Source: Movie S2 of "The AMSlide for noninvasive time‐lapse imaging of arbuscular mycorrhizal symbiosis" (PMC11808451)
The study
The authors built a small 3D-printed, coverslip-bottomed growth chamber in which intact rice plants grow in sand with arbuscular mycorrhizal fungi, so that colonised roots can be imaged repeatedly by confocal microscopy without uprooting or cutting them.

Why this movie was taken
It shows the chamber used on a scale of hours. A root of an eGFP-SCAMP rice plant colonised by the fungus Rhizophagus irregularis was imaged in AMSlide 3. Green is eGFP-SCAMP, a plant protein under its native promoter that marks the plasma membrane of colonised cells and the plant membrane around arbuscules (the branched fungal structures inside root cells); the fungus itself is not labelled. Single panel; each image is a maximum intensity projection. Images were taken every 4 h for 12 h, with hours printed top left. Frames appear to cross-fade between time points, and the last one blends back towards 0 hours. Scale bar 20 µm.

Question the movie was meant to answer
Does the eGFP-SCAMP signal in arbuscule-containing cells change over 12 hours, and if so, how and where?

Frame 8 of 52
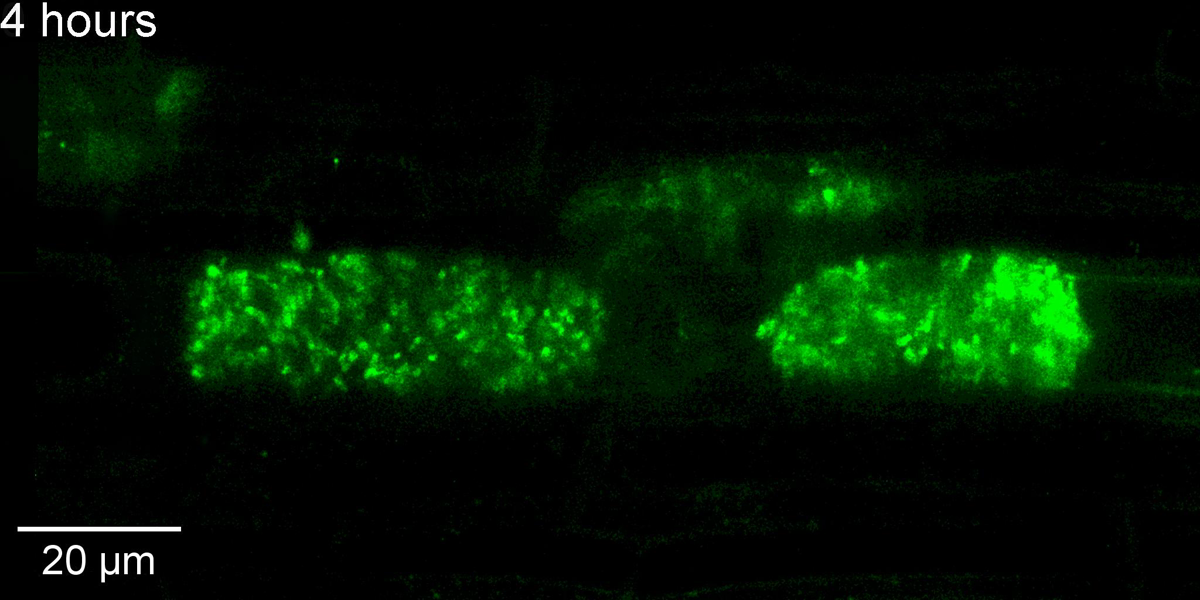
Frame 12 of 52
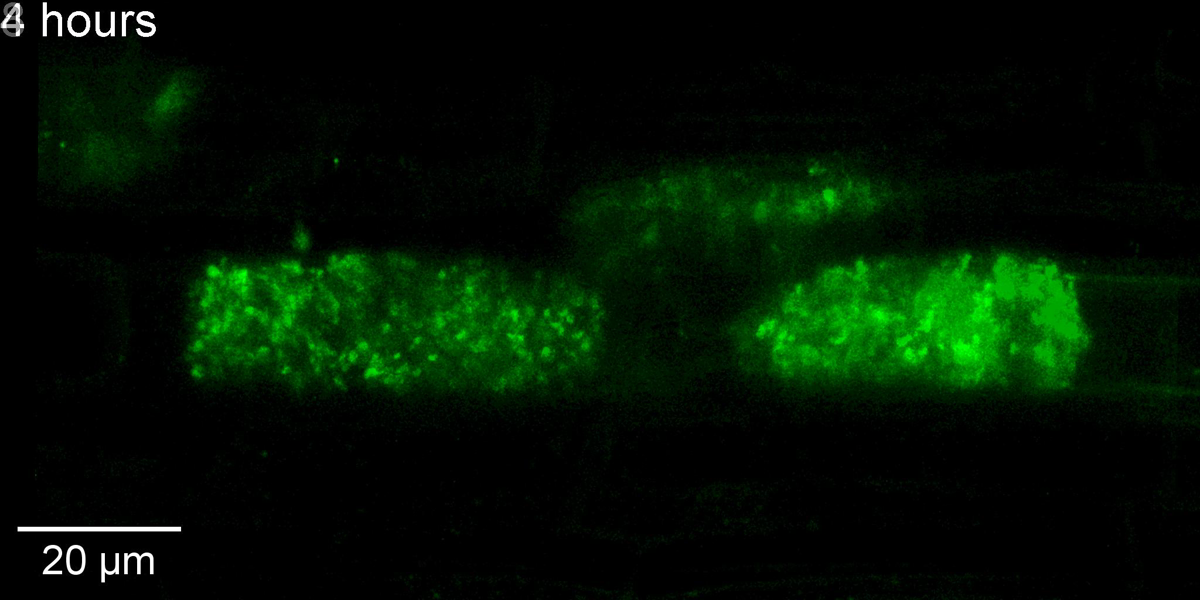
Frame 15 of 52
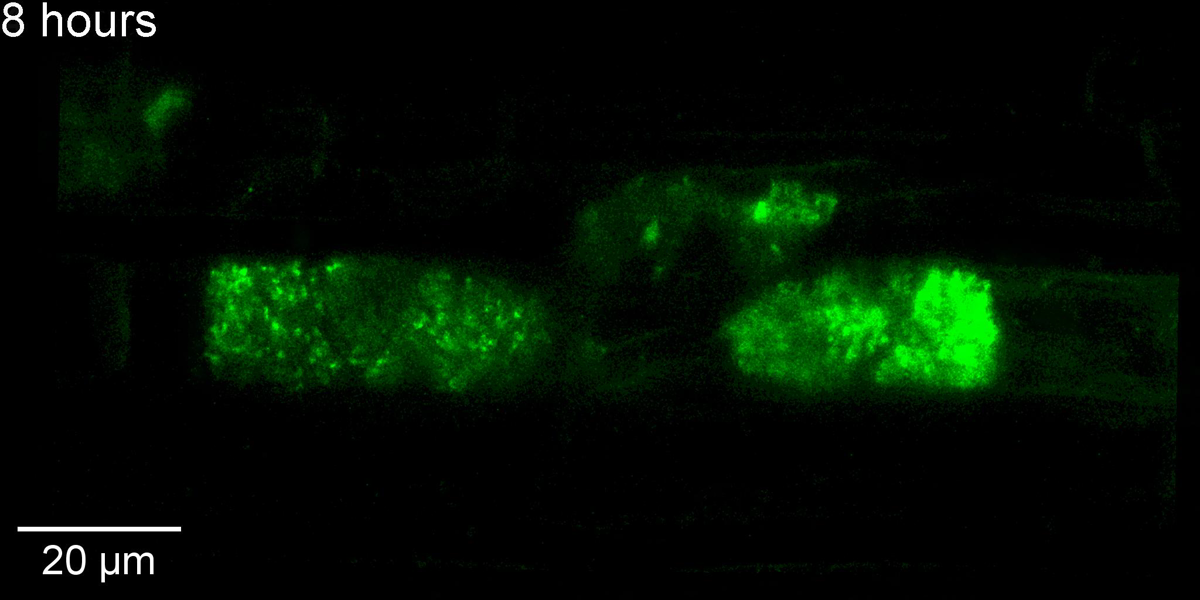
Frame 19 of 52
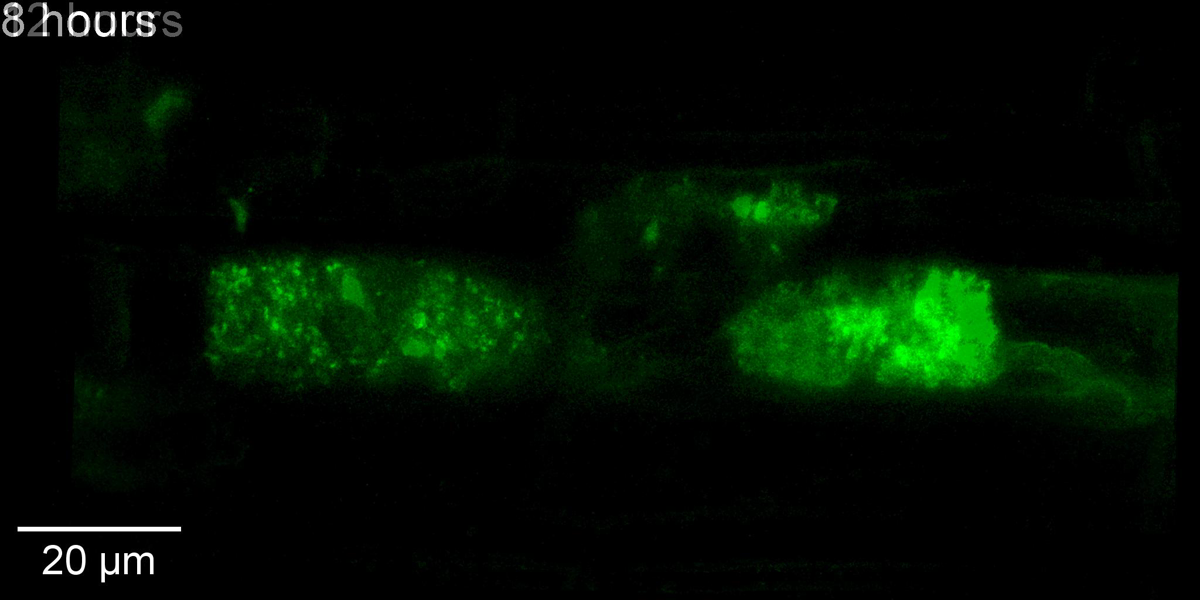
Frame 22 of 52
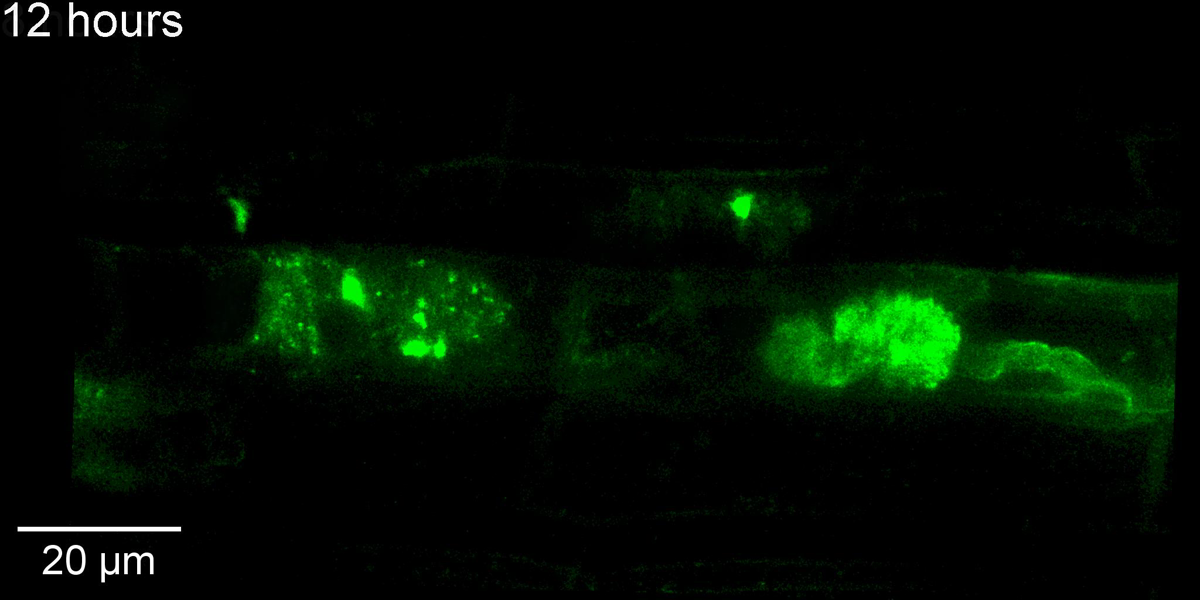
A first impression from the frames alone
Collapse looks two-phase: the arbuscule domain shortens first and leaves the side walls only later. Seen: between 0 and 8 h both eGFP-SCAMP domains lose about a third or more of their length but still span the cell's width. At 8 h the second cell's dense clump ends in a nearly straight transverse face, like a plug. Only at 12 h do both domains narrow, and the plug becomes a rounded lobe free of one side wall. Inference: end branches may be lost or retracted while lateral branches stay anchored to the cortical cytoplasm, and lateral release follows as a separate step. A single fungal deflation would more likely shrink the outline in all directions. Known: arbuscules collapse in stages, but I know of no established axial-then-lateral order. A depth change between 8 and 12 h could mimic narrowing.

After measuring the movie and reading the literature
Collapsing arbuscules shorten before their middles narrow
In two neighbouring rice root cells, collapsing fungal trees lost about a quarter to a third of their length in eight hours while their middles kept nearly the same projected width, but a third one in the same movie did not, and no test of why was possible.

What cannot be tested comes first: there are no z-stacks, no fungal or cytoskeleton label, and only four images 4 h apart. Anchoring of branches to the side walls, and a separate release step, are therefore untested.

An arbuscule is a fungal tree inside a root cell; here only the plant membrane around it is green. After correcting a display scale that shrinks by 7-12% at 8 and 12 h, the two bright arbuscules keep 0.74 and 0.66 of their length at 8 h but 1.00 and 0.98 of their mid-body width. By 12 h width is about 0.8. Intensity spread, which needs no threshold, agrees: it falls strongly along the cell and changes by 5% or less across it until 8 h.

That is 2 of 3 arbuscules in this movie. The third, above them, is already 24% narrower at 8 h at the threshold that holds it together. In the daily rice movie, 1 of 3 shortens at constant width, one narrows more than it shortens and one shrinks almost proportionally. So the pattern holds in 3 of 6 intervals measured and is not a rule for collapse.

Even in the two main cells, the two-step wording is too strong. Their retreating ends taper by 4-8 h. In the right cell the signal along the upper wall, relative to the core, falls from 0.68 to 0.41 by 8 h, before the supposed lateral phase. The straight 'plug' face exists at 0 h. The 12 h image matches the first poorly (0.37), so tilt or depth probably adds to the late narrowing, although the right cell's membrane rails stay put while its lobe leaves the upper wall.

My reading, an inference, is variable inward withdrawal in long narrow cells, where the farthest branches lie at the ends; length can then fall first without any anchor. Projection hiding earlier lateral loss is the main rival.

The source paper says branches withdrew and material clumped; Fig 3B shows the shortening but stops at 8 h. The nearest paper opened, PMC13282384, describes early collapse as clumped branches retracted from the cell boundary, with variable trajectories and area measurements. What remains is a small geometric detail in two cells of one root. Fig S5 could not be displayed, and the Kobae time-lapse papers were not reachable. Stacks every 15-30 min with a fungal label, giving length, width and depth, would decide it.

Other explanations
1. Two discrete steps with lateral anchoring (about 7%). For: body width in two cells is flat to 8 h and about 0.8 at 12 h. Against: ends taper by 4-8 h; the right cell's upper flank dims by 8 h; three of six collapse intervals lack constant width. Needs a cytoskeleton marker; cannot be tested here.
2. Near-proportional shrinkage, with a maximum projection hiding early lateral loss (about 20%). For: the third arbuscule and two in s004; the flank measurement. Against: in the two main cells both the threshold widths and the intensity spread stay within about 5% to 8 h. Needs z-stacks.
3. The 12 h narrowing is depth or tilt (about 13% as the whole cause of that phase; likely contributor). For: match to 0 h falls to 0.37 and a neighbour's signal newly appears. Against: the right cell's rails stay near y 275-280 and 390-400 while the lobe leaves the upper wall.
4. Display scaling as sole cause: rejected; it is 7-12% against raw length losses of 32-39%.
5. Dimming as sole cause: unlikely in the right cell, whose core brightens (109 to 146 by 8 h) as it shortens; it may exaggerate loss in the left cell and the dim upper arbuscule.

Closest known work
PMC13282384 (opened), Nat Commun 2026, same reporter and chamber. Same: early collapse is 'clumped branches retracted from the cell boundary', then 'a single mass'; area tracked daily in 56 arbuscules, with variable trajectories and imaging at 2 h intervals. Differs: passages read use area and do not separate length from width. Its movies were not available here and could settle or pre-empt the point. What is left as new: only the measured length-before-width order in two cells.
PMC11808451 (opened): branches withdraw then clump; no axis.
PMC9746496 (opened by keyword): microtubule changes in senescent arbuscules; no outline geometry.
PMC5784984 (search listing only). The Kobae time-lapse papers were not found in the searchable set; earlier description there is not excluded.

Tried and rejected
Needed tests that cannot be run: width and depth in z-stacks, 15-30 min sampling, a fungal label, a cytoskeleton marker. Tests run that came out partly against: third arbuscule, flank signal, and s004 re-measured. Early width windows cut off the cell top and were replaced. Threshold 80 fragments the masks. Earlier s004 boxes clipped or merged neighbours; wider boxes were used, still ignoring tilt. The bright hypha-like strand beyond x=980 at 12 h was excluded. Whether the compartment beyond the right cell's 0 h transverse face is the same cell is unresolved. Literature searches gave no axial-then-lateral order.

